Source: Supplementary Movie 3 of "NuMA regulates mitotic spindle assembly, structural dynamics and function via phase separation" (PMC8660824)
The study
The authors examine how NuMA, a large microtubule-associated protein, behaves in dividing human cells and what it does for the mitotic spindle. They use depletion, mutants, drugs and live imaging.

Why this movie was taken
It is the control (no nocodazole) for a companion movie in which microtubules are depolymerised with nocodazole. The cells are human HCT116 NuMA-mACF cells, whose own NuMA carries an mClover tag (and a degron for induced depletion; this is the normal, control condition). Live spinning-disk confocal imaging around nuclear envelope breakdown; the envelope and the DNA have no marker of their own. Three panels of the same field: left, NuMA-mClover (green); middle, microtubules stained with SiR-tubulin (purple); right, merge. The printed clock runs from 00:00:00 to 00:19:59.766 over 60 frames, about 20 s per frame; the legend instead says one image every 40 s, so the interval is uncertain. Scale bar 10 µm.

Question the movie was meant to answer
How is NuMA distributed as the cell enters mitosis, does its distribution or form change over time, and how does it relate to the microtubules?

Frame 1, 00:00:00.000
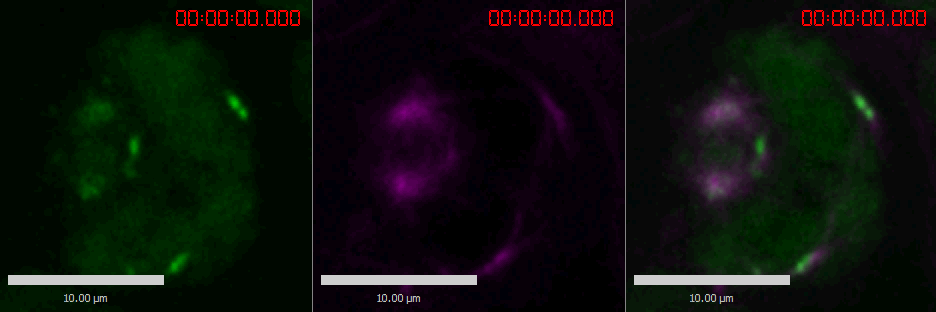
NuMA is a long coiled-coil protein that interphase cells import into the nucleus, away from most microtubules. When the envelope opens at mitotic entry, NuMA meets cytoplasmic microtubules and dynein-dynactin. From other work, it binds both, gathers at microtubule minus ends and helps focus them into spindle poles. Because this cell's own NuMA carries mClover and SiR-tubulin reports the microtubules, the movie can show where NuMA goes and in what form when microtubules are intact, as the reference for the nocodazole experiment.

The cell appears to be at, or just past, the start of envelope breakdown. Most NuMA still fills a broad nuclear territory about 12 µm across, which remains poor in microtubules. Beside it, two centrosomal asters sit roughly 5 µm apart, linked by an arc of microtubules, and both already carry faint NuMA. Since NuMA is normally nuclear, this suggests the envelope is already leaky, although it has no marker here. NuMA is also concentrated in a few compact foci: one on the arc between the asters, others at the far nuclear edge, where they overlap or abut microtubule bundles. These are probably places where released NuMA first meets microtubules; whether they are assemblies or simply dense binding to bundles cannot be told from one frame.

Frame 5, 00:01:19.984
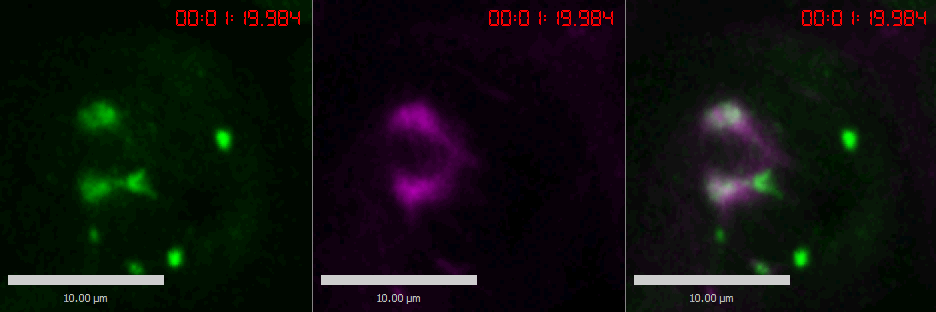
The nucleus is emptying of NuMA. Its diffuse pool falls progressively over these 80 s to about a third to a half of its starting level, as expected if the envelope becomes permeable, and a little NuMA begins to appear in the cytoplasm. Over the same interval NuMA brightens at both asters and at the foci, so released protein is probably captured there. Binding to minus ends could suffice, because in other mitotic cells NuMA reaches them even when dynein is inhibited (PMC5706958); dynein may add to it.

Away from the asters, the far-edge foci shorten from streaks lying along bundles into compact, rounded bodies. Midway, microtubules converge on them as small vertices, suggesting that NuMA, probably with dynein, gathers non-centrosomal minus ends. In the last step those bundles vanish while the foci stay bright, but the tubulin pattern outside the cell changes at the same moment, so the tubulin image probably missed this plane. It does not show that the foci can outlast their microtubules. The focus on the arc behaves differently: it spreads into a forked shape along microtubules and becomes bridged to the nearer aster, probably being drawn toward that pole. The two asters remain a little under 5 µm apart.

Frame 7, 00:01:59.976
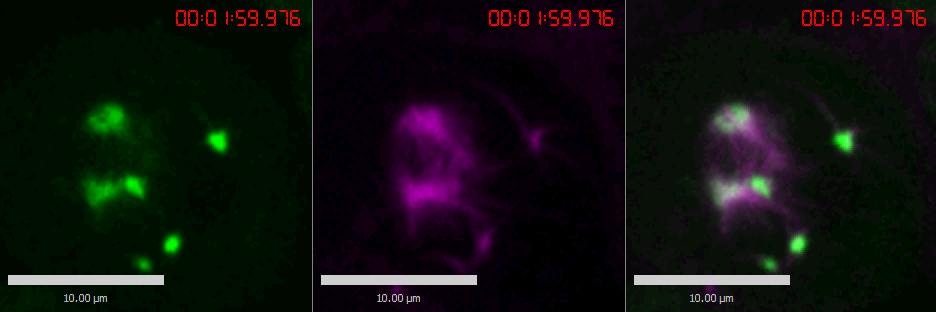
The cell has finished releasing its nuclear NuMA: the diffuse pool in the former nucleus drops to the level of the surrounding cytoplasm, and the remaining soluble NuMA spreads thinly through the whole cell. What stays concentrated is the NuMA at the asters and in the foci, so retention there now depends on binding or self-association rather than on the envelope.

The foci remain microtubule hubs. The one farthest from the asters sits at the centre of a small star with a long curved arm, and takes on an angular shape, as if pulled by its bundles. Another focus has a curved bundle reaching the lower aster and moves about 0.9 µm toward it. NuMA with dynein clustering the minus ends of these bundles would explain both.

The small focus below the lower aster travels about 1.3 µm toward it, then is no longer separate, probably merging there. That inward path fits dynein-driven transport. The forked focus rounds up beside the same pole. Microtubules fill the space between the asters, but the poles stay a little under 5 µm apart, so the spindle is assembling without yet lengthening.

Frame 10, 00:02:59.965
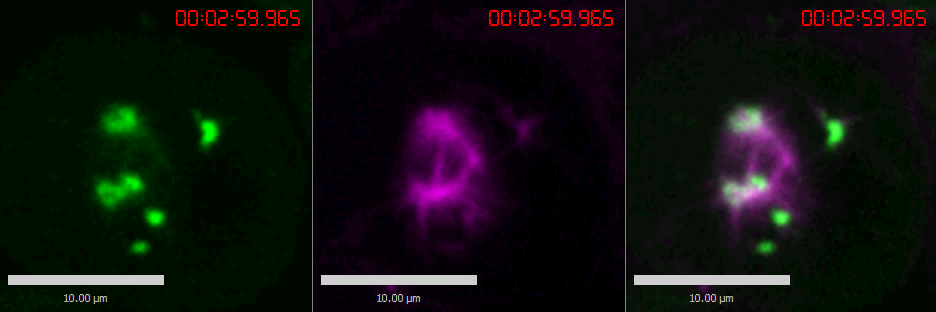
The spindle is gathering the outlying NuMA foci toward its poles. The nearer outlying focus travels about 2 µm toward the lower pole, creeping for two steps and then covering about 1.3 µm in the last 20 s. Its dimmer neighbour also moves inward late, while the formerly forked focus closes up against polar NuMA. The sudden pull after slow drift suggests that dynein engaged microtubules linking focus and pole, although dynein is not labelled.

The far focus moves less, about 1 µm, and bends into a crescent with a thin NuMA tail along its microtubule bundle. By the end a very faint fibre also runs from it to the spindle flank, a possible track. The focus is thus cohesive but deformable, probably under uneven pulling.

Between the poles, microtubules consolidate into thicker bundles, one with a bright bend that carries little NuMA. Microtubule density alone therefore does not set NuMA accumulation; concentration near minus ends or self-association fits better. The poles do not separate and lie about 4.5 µm apart, so focus gathering does not require spindle elongation.

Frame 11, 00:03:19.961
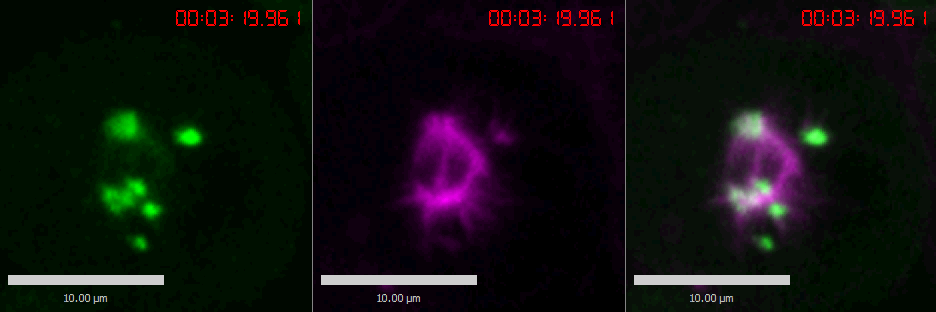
The spindle has now captured the far NuMA focus, which until now had lagged behind. In one step it travels about 1.3 µm toward the spindle, pulling its thin tail in and changing from a crescent into a compact ovoid elongated along its path. Its small microtubule star loses its longer arms, but the microtubule signal at the focus itself is as strong as before, so NuMA travels together with a compact microtubule cluster rather than alone. Dynein pulling along the faint fibre that had joined the focus to the spindle flank could explain the jump, as a similar link could for the nearer focus. The heading lies between the upper pole and the spindle's flank, so its destination is unclear.

The nearer focus closes about another 1 µm on the lower polar NuMA, partly because the pole itself shifts toward it. There, NuMA clumps sit side by side without blending, whereas the upper polar NuMA compacts. Microtubule bundles now radiate more strongly from the lower pole; pole separation is still unchanged.

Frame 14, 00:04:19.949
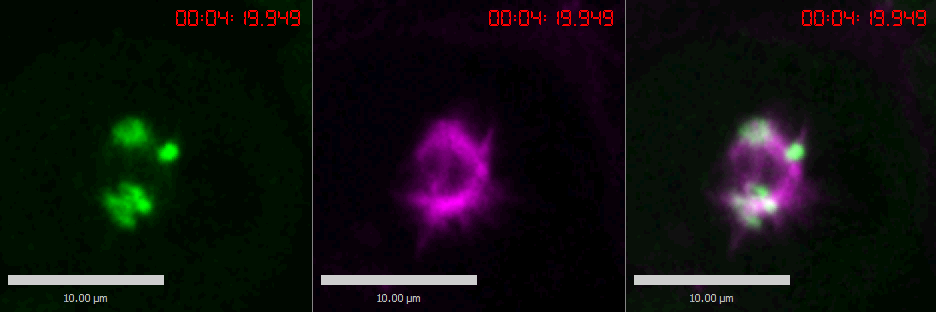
The spindle has now gathered every outlying NuMA focus visible in this plane. The far focus travels about 0.9 µm, then 0.6 µm, then almost stops at the spindle flank, nearer the upper pole, which settles the uncertain heading noted earlier. Its small microtubule cluster moves in with it, and the focus ends at the base of a thin bundle projecting from the flank. NuMA is thus probably holding a minus-end cluster that dynein hauls along spindle microtubules. The stall, so far only one step long, might reflect crosslinking to the flank or a switch between tracks.

At the lower pole, the nearer focus docks and the dim one follows, moving fast and then more slowly before joining the polar mass. The docked NuMA keeps its lobes and uneven brightness, so coalescence is incomplete on this timescale; these assemblies do not relax like freely flowing droplets, although microtubules could be holding their shape. The polar NuMA masses lie about 4.4 µm apart, so gathering has still not been accompanied by elongation.

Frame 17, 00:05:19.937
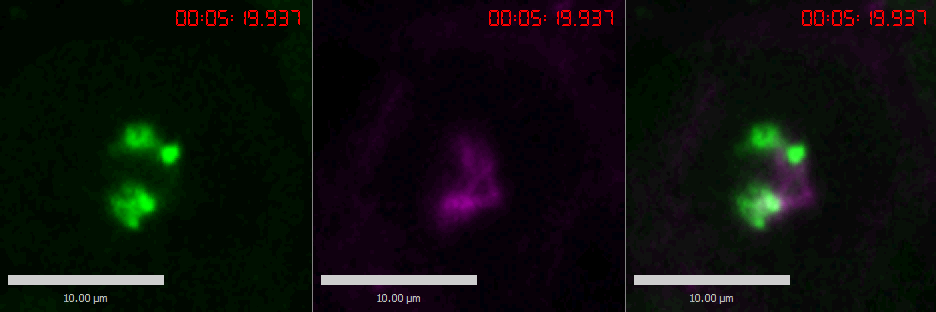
The spindle is completing the docking of its captured NuMA. The flank focus closes a further few tenths of a micrometre on the upper polar NuMA and then holds, as expected if its clustered minus ends are becoming crosslinked near that pole. The poles draw slightly closer, from about 4.4 to 4.2 µm, so no outward force yet dominates.

The tubulin images here must be read with care. In all the steps after the last note the pattern outside the cell changes, with a streak appearing beside it, so they probably sample a different plane. The apparent shortening of the thin bundle projecting at the focus is therefore not reliable. In the last 20 s step the spindle's tubulin signal drops sharply to a weak band and a small mesh. Such rapid, widespread disassembly would be surprising in an untreated cell, and signal outside the cell persists, so a further missed plane is much likelier.

NuMA remains bright at both poles and in the flank focus, with the upper patch becoming notched and the lower one slightly rounder. Because the tubulin image probably belongs to another plane, this does not show that NuMA assemblies can outlast their microtubules.

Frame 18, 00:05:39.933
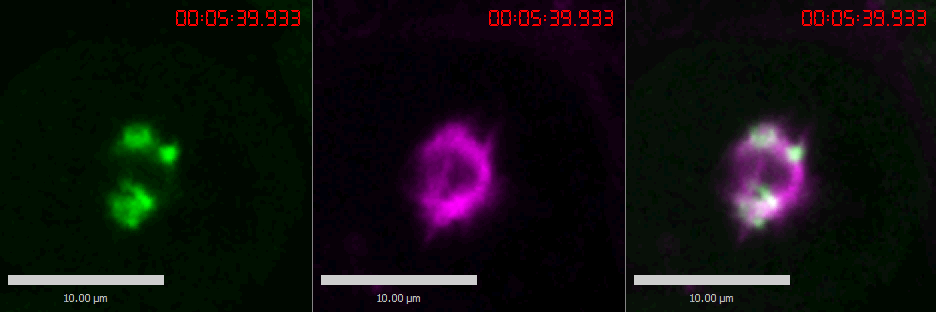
The spindle has its full microtubule array. One 20 s step after the dim frame, strong bundles again join the poles around a microtubule-poor centre, with the thin flank bundle still projecting and the tubulin pattern outside the cell back to its earlier form. Rebuilding the same architecture that fast is implausible, so this frame, not the dim one, shows how NuMA relates to microtubules.

NuMA hardly moves. It stays at both poles, slightly dimmer overall, and the captured focus remains at the base of the thin bundle projecting from the flank, about 2 µm from the upper polar NuMA, consistent with a stable attachment to clustered minus ends. The thick flank bundle between the poles is among the brightest microtubule structures yet carries little NuMA, which again argues that NuMA does not simply follow microtubule density. The lower NuMA mass remains lobed, and the poles are about 4.2 µm apart.

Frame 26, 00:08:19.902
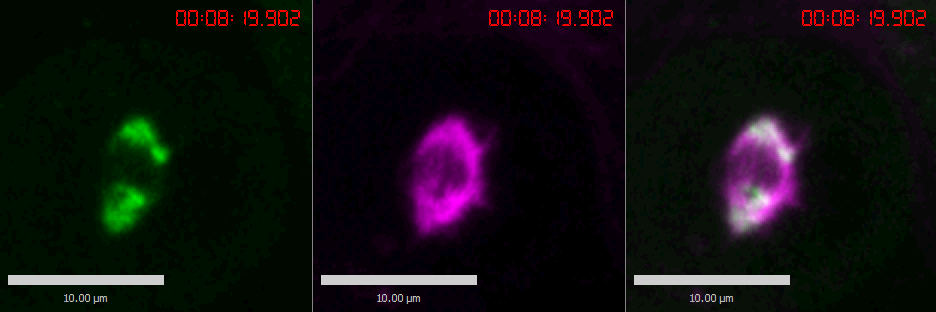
The spindle is becoming bipolar and longer. From about 4.2 µm, the centres of its polar NuMA masses separate gradually by roughly 0.7 µm, and the microtubule array lengthens by a similar amount while changing from a rounded ring into a narrower, tapered ellipse. Outward sliding of antiparallel microtubules by a motor such as Eg5 would explain this, although a tilted spindle levelling into the focal plane could contribute.

The flank focus is being linked to the upper pole without travelling to it. It stays about 2 µm from the polar cap and drifts mainly with the spindle as a whole, but NuMA fills the gap until focus and pole form one continuous curved band. At the same time the focus dims from nearly twice as bright as the cap to about 1.4 times. NuMA is therefore probably redistributing from a fixed, microtubule-anchored knob, by exchange or by spreading along microtubules, rather than the knob being hauled poleward. Its thin microtubule bundle still projects.

Lower-pole NuMA elongates along the spindle axis and tapers outward, suggesting that microtubule forces are reshaping it. The spindle's middle stays NuMA-poor.

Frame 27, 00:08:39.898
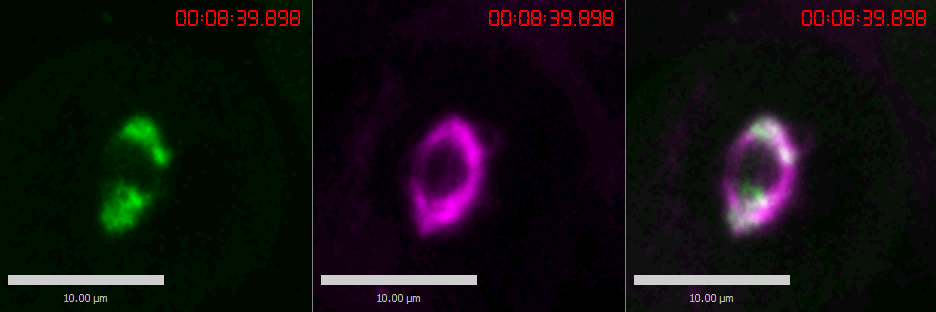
The spindle keeps its poles and their NuMA in place. NuMA still forms the curved band from the upper pole to the captured knob, the lower mass remains granular, and pole spacing increases by no more than about 0.1 µm, so nothing in the NuMA pattern indicates a rearrangement.

The microtubules look different, as a cleaner hollow ellipse with the interior mesh and the projecting flank bundles almost gone. This probably reflects a different plane rather than bundling or turnover, because the tubulin pattern outside the spindle changes in the same step and the streak beside the cell reappears, as in the earlier dim frame. The fading of the projecting bundle therefore says nothing about how the knob is attached, and NuMA and microtubule densities cannot be compared point for point here.

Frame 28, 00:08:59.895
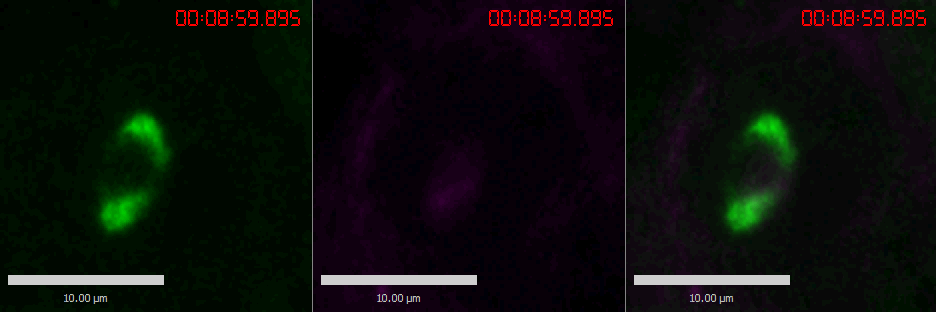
The spindle probably remains intact, even though SiR-tubulin has dropped within one 20 s step to a faint haze filling the former ellipse. The same loss reversed within a step at about 5 min, and signal in the surrounding cells persists here too, so a missed plane is likelier than sudden disassembly. This frame therefore cannot show how NuMA relates to microtubules.

NuMA stays bright at both poles and looks smoother and more polar: the knob fades into a tapering band, the lower mass loses its granular inner edge, and the centres of the two masses appear about 0.6 µm farther apart. Total NuMA signal falls by about 15% in the same step, however, so the NuMA image has probably shifted plane as well. These changes are too abrupt, compared with the slow separation before, to be read as further poleward gathering or elongation.

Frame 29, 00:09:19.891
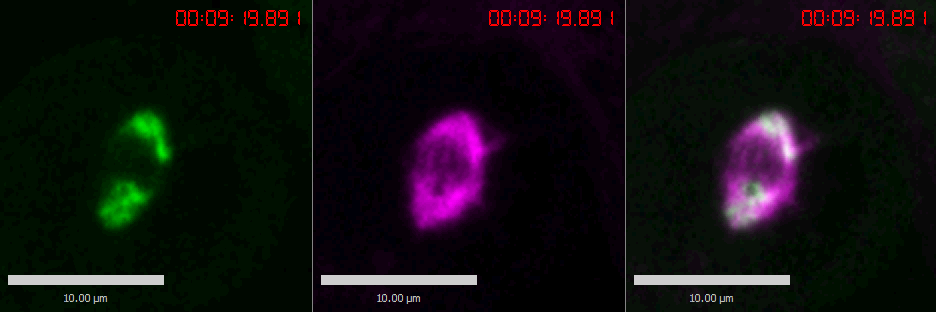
The spindle is intact. Its full microtubule array is back one 20 s step after the dim frame, too fast for reassembly of the same architecture, so the SiR-tubulin drop was almost certainly a missed plane. Fine fibres again cross the interior and the thin bundle again projects from the flank.

NuMA shows a distinct knob at the end of the upper-pole band and a granular lower mass with a broad inner edge, as it did before the dim frame, so its smoother, more polar look there was focal too. The knob sits where the projecting bundle meets a very bright stretch of flank microtubules, consistent with NuMA still holding clustered minus ends there. At the lower pole, NuMA's inner edge surrounds and partly fills a small microtubule-poor gap, so its local form does not simply copy microtubule density. Compared with the last NuMA image in good focus, the polar masses are about 0.2 µm farther apart, in line with the slow elongation already under way.

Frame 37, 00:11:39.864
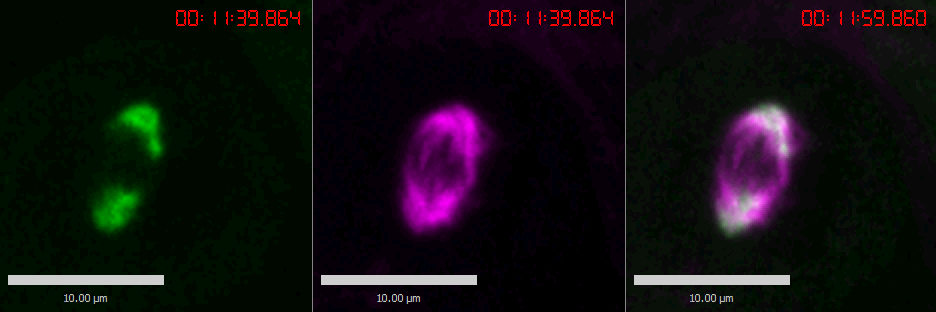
The spindle keeps lengthening while NuMA compacts at its poles. The centres of the polar NuMA masses move apart gradually by about 0.9 µm, and the microtubule array grows by roughly 0.6 µm and narrows. Outward sliding by a motor such as Eg5 remains the likeliest driver, although some levelling of a tilted spindle could contribute.

The lower NuMA mass closes its small inner gap over several steps and becomes smoother and more compact. This progresses step by step, so dynein-driven gathering of minus ends is plausible. At the upper pole, NuMA broadens into a cap while the band to the flank knob thins and the knob dims until it is no brighter than the cap. The knob stays roughly 2 µm from the cap, so its NuMA is probably redistributing rather than the knob moving poleward; its projecting microtubule bundle shrinks to a stub. The last NuMA image repeats the one before it, so exact overlap at the end of this interval cannot be judged.

Inside the spindle, separate lengthwise microtubule bundles emerge between darker gaps. These may be maturing kinetochore fibres, though kinetochores and chromosomes are unlabelled. NuMA remains sparse along them.

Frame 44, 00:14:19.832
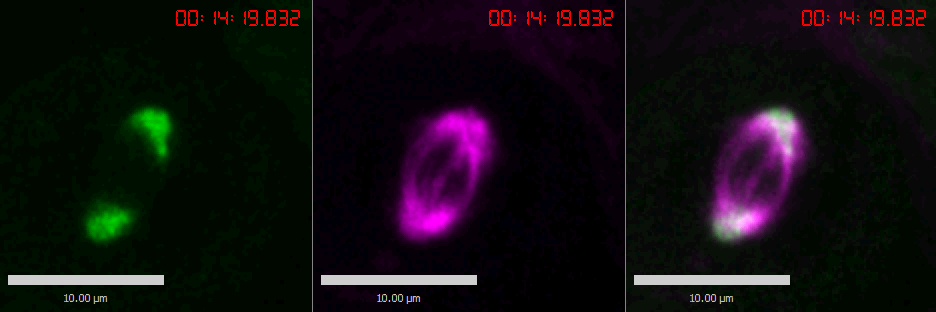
The spindle is focusing its poles as it elongates. NuMA withdraws from the interior toward both ends, while the centres of its polar masses move apart steadily by roughly 1.1 µm. The microtubule array lengthens by about 0.6 µm, so about half of that separation is probably spindle elongation and the rest NuMA redistributing outward within each pole. At the lower pole, NuMA's inner edge retreats by about 0.9 µm and the elongated mass flattens into a compact cap, as expected if dynein keeps gathering NuMA-bound minus ends.

At the upper pole, cap, band and knob become a wedge with its tip still along the flank, and the projecting microtubule stub disappears. The captured NuMA is therefore being integrated, though not fully.

The interior clears into a few distinct lengthwise bundles, strengthening the guess that kinetochore fibres are forming, although chromosomes are unlabelled. The brightest lower-pole microtubules lie beside the NuMA peak rather than beneath it, so the two densities still differ.

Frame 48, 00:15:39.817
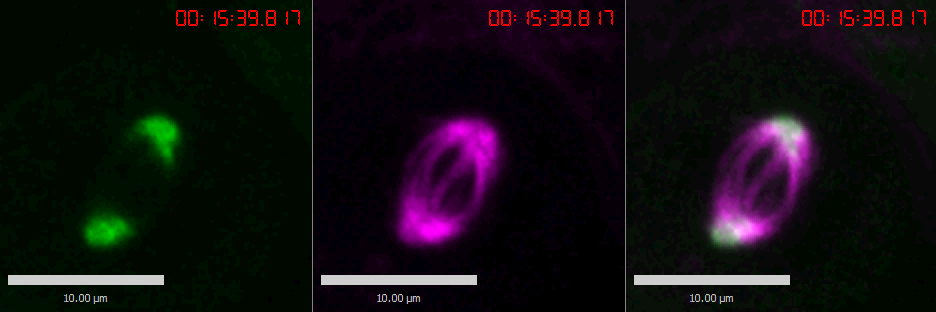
The spindle is now maintaining its bipolar form more than remodelling it. Its NuMA-marked ends separate by about 0.3 µm while the microtubule array hardly lengthens, so elongation has nearly stopped. The array tilts by about 4-5° as its upper end swings sideways, then shifts roughly 0.5 µm, mostly in the last two steps. Cortical dynein pulling on astral microtubules could do this, but no cortical NuMA is visible and cell drift could account for the shift.

NuMA at the lower pole flattens further, consistent with continued minus-end gathering. The upper wedge keeps its tip along the flank but becomes slightly shorter, by about 0.2 µm, so integration of the captured NuMA continues slowly, perhaps because the minus ends it holds are crosslinked into that bundle.

Inside the spindle, lengthwise bundles are more clearly separated, with NuMA still sparse along them. At both poles, NuMA extends slightly beyond the brightest microtubules as an outer cap, as expected if it concentrates at minus ends rather than along whole fibres.

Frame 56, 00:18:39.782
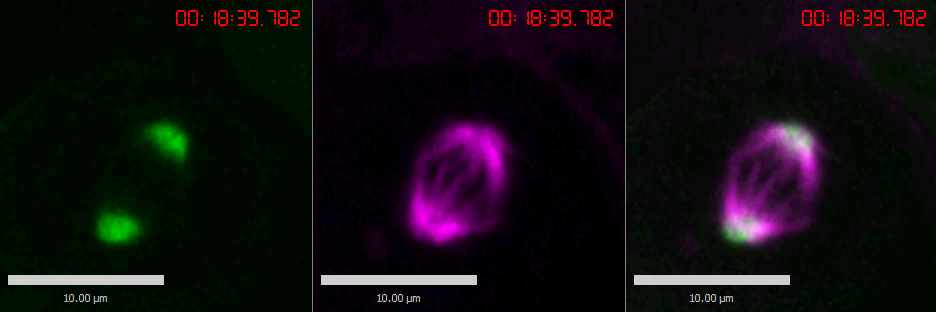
The spindle is becoming shorter and broader, while its NuMA gathers into two compact polar caps. The NuMA masses hold about 7 µm apart until roughly 17:20, then draw closer by about 0.4 µm by 18:40. Around the same time one flank bulges and the narrow ellipse of microtubules widens by about 1 µm toward a barrel; the movie skips one time point just there, so the suddenness of the bulge is uncertain. A shift in force balance, with inward pull from maturing kinetochore fibres or dynein offsetting outward sliding, could explain this; tilting out of the focal plane could also shorten it.

At the upper pole, NuMA keeps withdrawing its flank tip over several steps, leaving a compact oval, so integration of the captured NuMA now looks nearly complete. Lower-pole NuMA rounds up instead of continuing to flatten.

Microtubule bundles fan from the lower pole and fade near mid-spindle, and the bright upper flank bundle also weakens there. This pattern suggests fibres ending at kinetochores, which are unlabelled. NuMA remains confined to the poles, as expected for minus-end enrichment.

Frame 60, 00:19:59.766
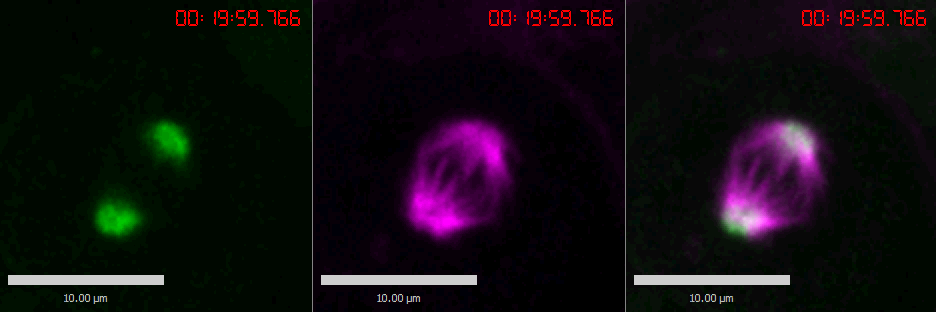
The spindle continues to shorten without losing its two-pole organisation. The NuMA masses draw closer by another 0.4-0.5 µm, mostly in the first 40-60 s, then hold near 6 µm. The microtubule array becomes rounder because its length falls while its width stays at about 6.2 µm, so the broadening has ended. Inward force from kinetochore fibres or dynein could outweigh outward sliding, though tilting out of plane remains possible. No anaphase separation is seen, and without a chromosome marker the stage cannot be fixed.

NuMA keeps two compact caps. The lower one overlaps bright microtubules more fully but still extends past them on its outer side, and the upper one rounds up further with no return of the flank tip. Microtubule bundles still fan from the lower pole into an interior almost free of NuMA.

Over the movie, NuMA has gone from a nuclear pool, through scattered foci, to the poles. Intact microtubules thus accompany its gathering, but whether they are required, or whether foci form without them, needs the nocodazole comparison.

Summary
As the cell enters mitosis, NuMA leaves the nucleus and becomes concentrated at the minus-end regions of the spindle, probably by binding microtubules and dynein. At 00:00, most NuMA is diffuse in the nuclear territory, with faint NuMA on two asters and bright foci along microtubule bundles at the nuclear edge. The diffuse pool falls progressively and by 02:00 matches a thin, cell-wide background, while asters and foci brighten. Between about 02:00 and 04:20, the outlying foci move inward, often in sudden steps. Most join the lower pole; the farthest docks on the spindle flank.

From about 06:20 to 15:00 the spindle lengthens steadily: its polar NuMA masses go from about 4.2 to 7 µm apart, part of it by NuMA withdrawing outward, while the flank focus slowly merges with upper-pole NuMA. After about 17:20 the spindle shortens, broadening until 18:40, and two compact caps end about 6 µm apart at 20:00. No anaphase is seen. The brief tubulin losses at 01:20, 05:20 and 09:00, and milder changes in several other frames, are missed focal planes.

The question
The movie answers clearly for distribution and partly for form and mechanism. NuMA goes from a nuclear pool (00:00), through scattered compact foci (03:20), to a polar mass plus an upper-pole band with a flank knob (08:20, 11:40), and finally two polar caps (20:00). Its foci deform, dock and merge slowly. In every in-focus frame the outlying foci carry microtubules, yet NuMA does not copy microtubule density, since bright bundles between the poles carry little of it. In the companion nocodazole movie (one cell), NuMA is diffuse until about 02:40 and then forms some 25 foci in the nuclear region by 06:00, without visible filaments; they are still scattered at 21:20. Intact microtubules are therefore not needed for foci to form, but probably are for gathering them into two poles. Neither movie identifies dynein. Overlap at 11:40 needs care, because the NuMA panel repeats the previous image.

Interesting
First, bright NuMA foci sit on bundles at the nuclear edge, away from both asters, then move inward in jumps with a compact microtubule cluster. A second untreated cell, in Movie 12, likewise shows foci at microtubule vertices that gather within minutes. They may collect non-centrosomal minus ends and deliver them to poles; reconstituted NuMA with dynein can carry minus ends as cargo (PMC11812572). I am confident of the movement, but only moderately of the cargo; imaging CAMSAP or γ-tubulin and inhibiting dynein would test it. Speeds assume the printed 20 s interval; the legend's 40 s matches the companion's clock.

Second, docked NuMA stays lobed for minutes. The flank knob sits about 2 µm from the polar cap from about 05:40 to 11:40 while dimming from about twice the cap's brightness to equal it, so its NuMA probably redistributes from a fixed site. NuMA may form slowly rearranging assemblies, or microtubules may hold their shape. Confidence is moderate; photobleaching foci with and without microtubules would separate these.

Third, the microtubule array and the line joining the polar NuMA both turn, by about 20-25°, between 08:20 and 20:00, so the spindle probably rotates in the plane rather than NuMA merely shifting. Its late shortening could be inward kinetochore-fibre force or tilt. Confidence in mechanism is low; three-dimensional imaging with centrosome, kinetochore and chromosome markers would decide.

